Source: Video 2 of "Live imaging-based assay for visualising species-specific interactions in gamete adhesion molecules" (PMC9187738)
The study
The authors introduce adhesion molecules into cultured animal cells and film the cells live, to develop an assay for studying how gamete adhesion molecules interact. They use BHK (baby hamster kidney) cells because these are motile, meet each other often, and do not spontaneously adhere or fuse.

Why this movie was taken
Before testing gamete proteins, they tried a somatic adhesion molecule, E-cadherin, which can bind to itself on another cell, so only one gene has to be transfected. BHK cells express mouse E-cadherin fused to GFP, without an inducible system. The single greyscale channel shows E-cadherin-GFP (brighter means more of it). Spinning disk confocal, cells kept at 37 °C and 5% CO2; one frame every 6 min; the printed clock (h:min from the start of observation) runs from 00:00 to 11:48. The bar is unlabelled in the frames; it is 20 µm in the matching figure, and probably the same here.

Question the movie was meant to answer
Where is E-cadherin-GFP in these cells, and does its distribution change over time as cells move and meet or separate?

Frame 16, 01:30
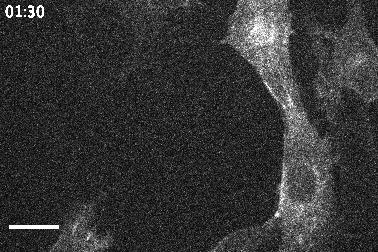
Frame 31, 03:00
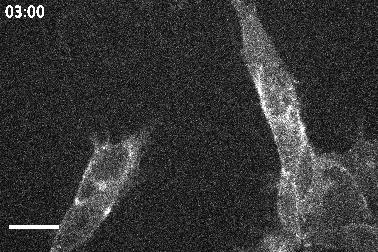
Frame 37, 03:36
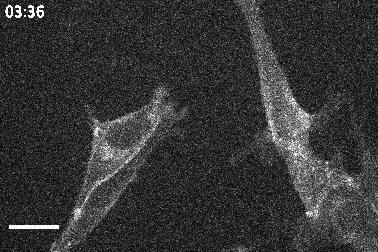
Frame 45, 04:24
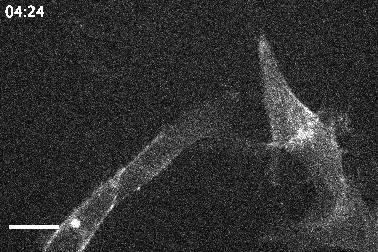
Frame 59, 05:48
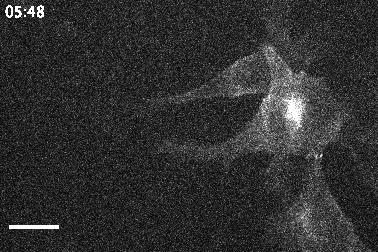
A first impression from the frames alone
The strongest E-cadherin-GFP foci sit at tiny or gap-bordering contacts rather than along broad ones. Seen: a corner spot (01:30), a bridge (02:00), tip puncta (05:18-05:42) and a gap corner (06:36-07:24, still bright at 08:00) are compact and very bright. The broad newcomer contact fades as it lengthens (07:42). Established: in some cell doublets, cadherin accumulates at the contact rim under actomyosin tension. Inference: cadherin density here may follow local tension or curvature more than contact area. The long lines at 03:42 and 08:12 are counterexamples, and bunched membrane would also brighten small contacts.

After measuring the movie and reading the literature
Small bright cadherin spots, but not the brightest
The glue protein E-cadherin does form compact bright spots at four small cell contacts in this movie, and these stand out more from their surroundings than an average stretch of a broad contact, but the brightest stretches of broad contacts, and even some untouched cell edges, are as bright or brighter.

What cannot be tested here comes first: there is no membrane dye, no force or myosin readout, no binding-dead cadherin and no second E-cadherin movie. The proposed cause, tension or curvature, is therefore untested.

BHK cells crawl, touch and part, and E-cadherin-GFP gathers where they meet. The first reader picked out compact bright spots at a corner, a thin bridge, a process tip and the corner of a gap. All 4 of 4 exist, last several frames and stand far above noise.

The ranking built on them does not hold. Two of 4 broad contacts are brighter (197-210) than every small one (125-172); neither raw brightness (p=1.0) nor brightness relative to the two cells (p=0.34) separates four small from four broad contacts. In one cell pair seen with both kinds at once, the broad contact is brighter in 3 of 3 frames, though nearby perinuclear signal helps it.

One measurement favours the reader. Averaged along the whole contact, the rise above the brighter flank is higher in 4 of 4 small contacts (63-99) than in 4 of 4 broad ones (38-54; p=0.029). The difference disappears when the best 3.6-um stretch of each broad contact is used (p=0.69), a comparison that favours broad contacts. So broad contacts are patchy, and a small contact resembles one bright patch. Three of 3 edges touching no visible cell overlap the small contacts on the same measure, so membrane seen edge-on may suffice. The tip puncta exceed both cell bodies together by 1.8-3.1 times, but single frames of other contacts do too.

If tension or shortening concentrated cadherin, the gap corner should brighten as it shrank from about 8 to 3-4 um. Its mean stayed flat and its peak fell (rho 0.56 with length). Broad contacts show no consistent rim. The newcomer contact does fade, while that cell slides past; the authors read this as detachment.

In the IZUMO1 movie, one cell pair shows early puncta dimmer than its later long line, so puncta are not special to E-cadherin.

The paper reports accumulation at contacts and plots precisely the broad newcomer contact; the gap corner is visible in Fig 2A but unremarked. The nearest work opened describes E-cadherin-GFP doublets with 0.8 um clusters ringing the contact edge; a review calls edge accumulations frequent. What remains new is small: four transient examples in crawling BHK cells.

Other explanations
1. Membrane geometry (edge-on or folded membrane) as a substantial contributor, about 50%, overlapping with the best explanation. For: 3 of 3 free edges as bright. Against: S3 exceeds both bodies. Untestable without a membrane dye.
2. Cadherin density follows tension or curvature as main cause, about 12%. For: S2 and S4 look stretched; whole-contact contrast is higher in 4 of 4 small contacts; tension-bearing punctate junctions are known elsewhere. Against: the shrinking S4 does not get denser; no consistent rim; tension unmeasured.
3. Rim clusters like those of E-cadherin-GFP S180 doublets, seen in section, about 25% for S4 only. For: S4 is beaded. Against: no consistent end enrichment in broad contacts.
4. Noise, compression or clipping as the source of the foci, under 5%: they persist 4-19 frames. Clipping may compress the brightest (mostly broad) contacts.
5. Newcomer fading is detachment or sliding rather than dilution by lengthening, about 60%; the paper reads it as detachment.

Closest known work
Nearest, PMC6481720 (opened): E-cadherin-GFP S180 doublets concentrate cadherin in a ring of about 0.8 um clusters at the contact edge, centre largely depleted. Same: compact E-cadherin-GFP clusters at contact margins in transfected cells. Differs: suspended doublets seen en face, mechanically sheared. Left as new: only that compact accumulations also occur at four transient contacts of crawling BHK cells, an expected extension.
PMC3722483 (opened): review; cadherin accumulations often at contact edges.
PMC4661603 (opened): punctate tensile VE-cadherin junctions in endothelium, with tension markers that are missing here.
PMC3215179 (opened): punctate vinculin at contacts along a wound edge in MDCK; resembles the gap corner, but vinculin.
PMC6258672, PMC6756789 (abstracts only): force and E-cadherin or junction assembly.

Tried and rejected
Absolute brightness ranking: 2 of 4 broad contacts exceed every small one. Rim enrichment: inconsistent. Densification of the shrinking S4: none, peak falls. Daughter-cell neck: my path missed the structure, discarded. Flank ratios up to 27 for S2 rejected because its flanks are empty. First Video 3 box could include a bright neighbour; replaced by a tight corridor. One S4 body reading (f78, value 3) is unreliable. My earlier statement that only the tip puncta exceed both cell bodies was too strong and is withdrawn.

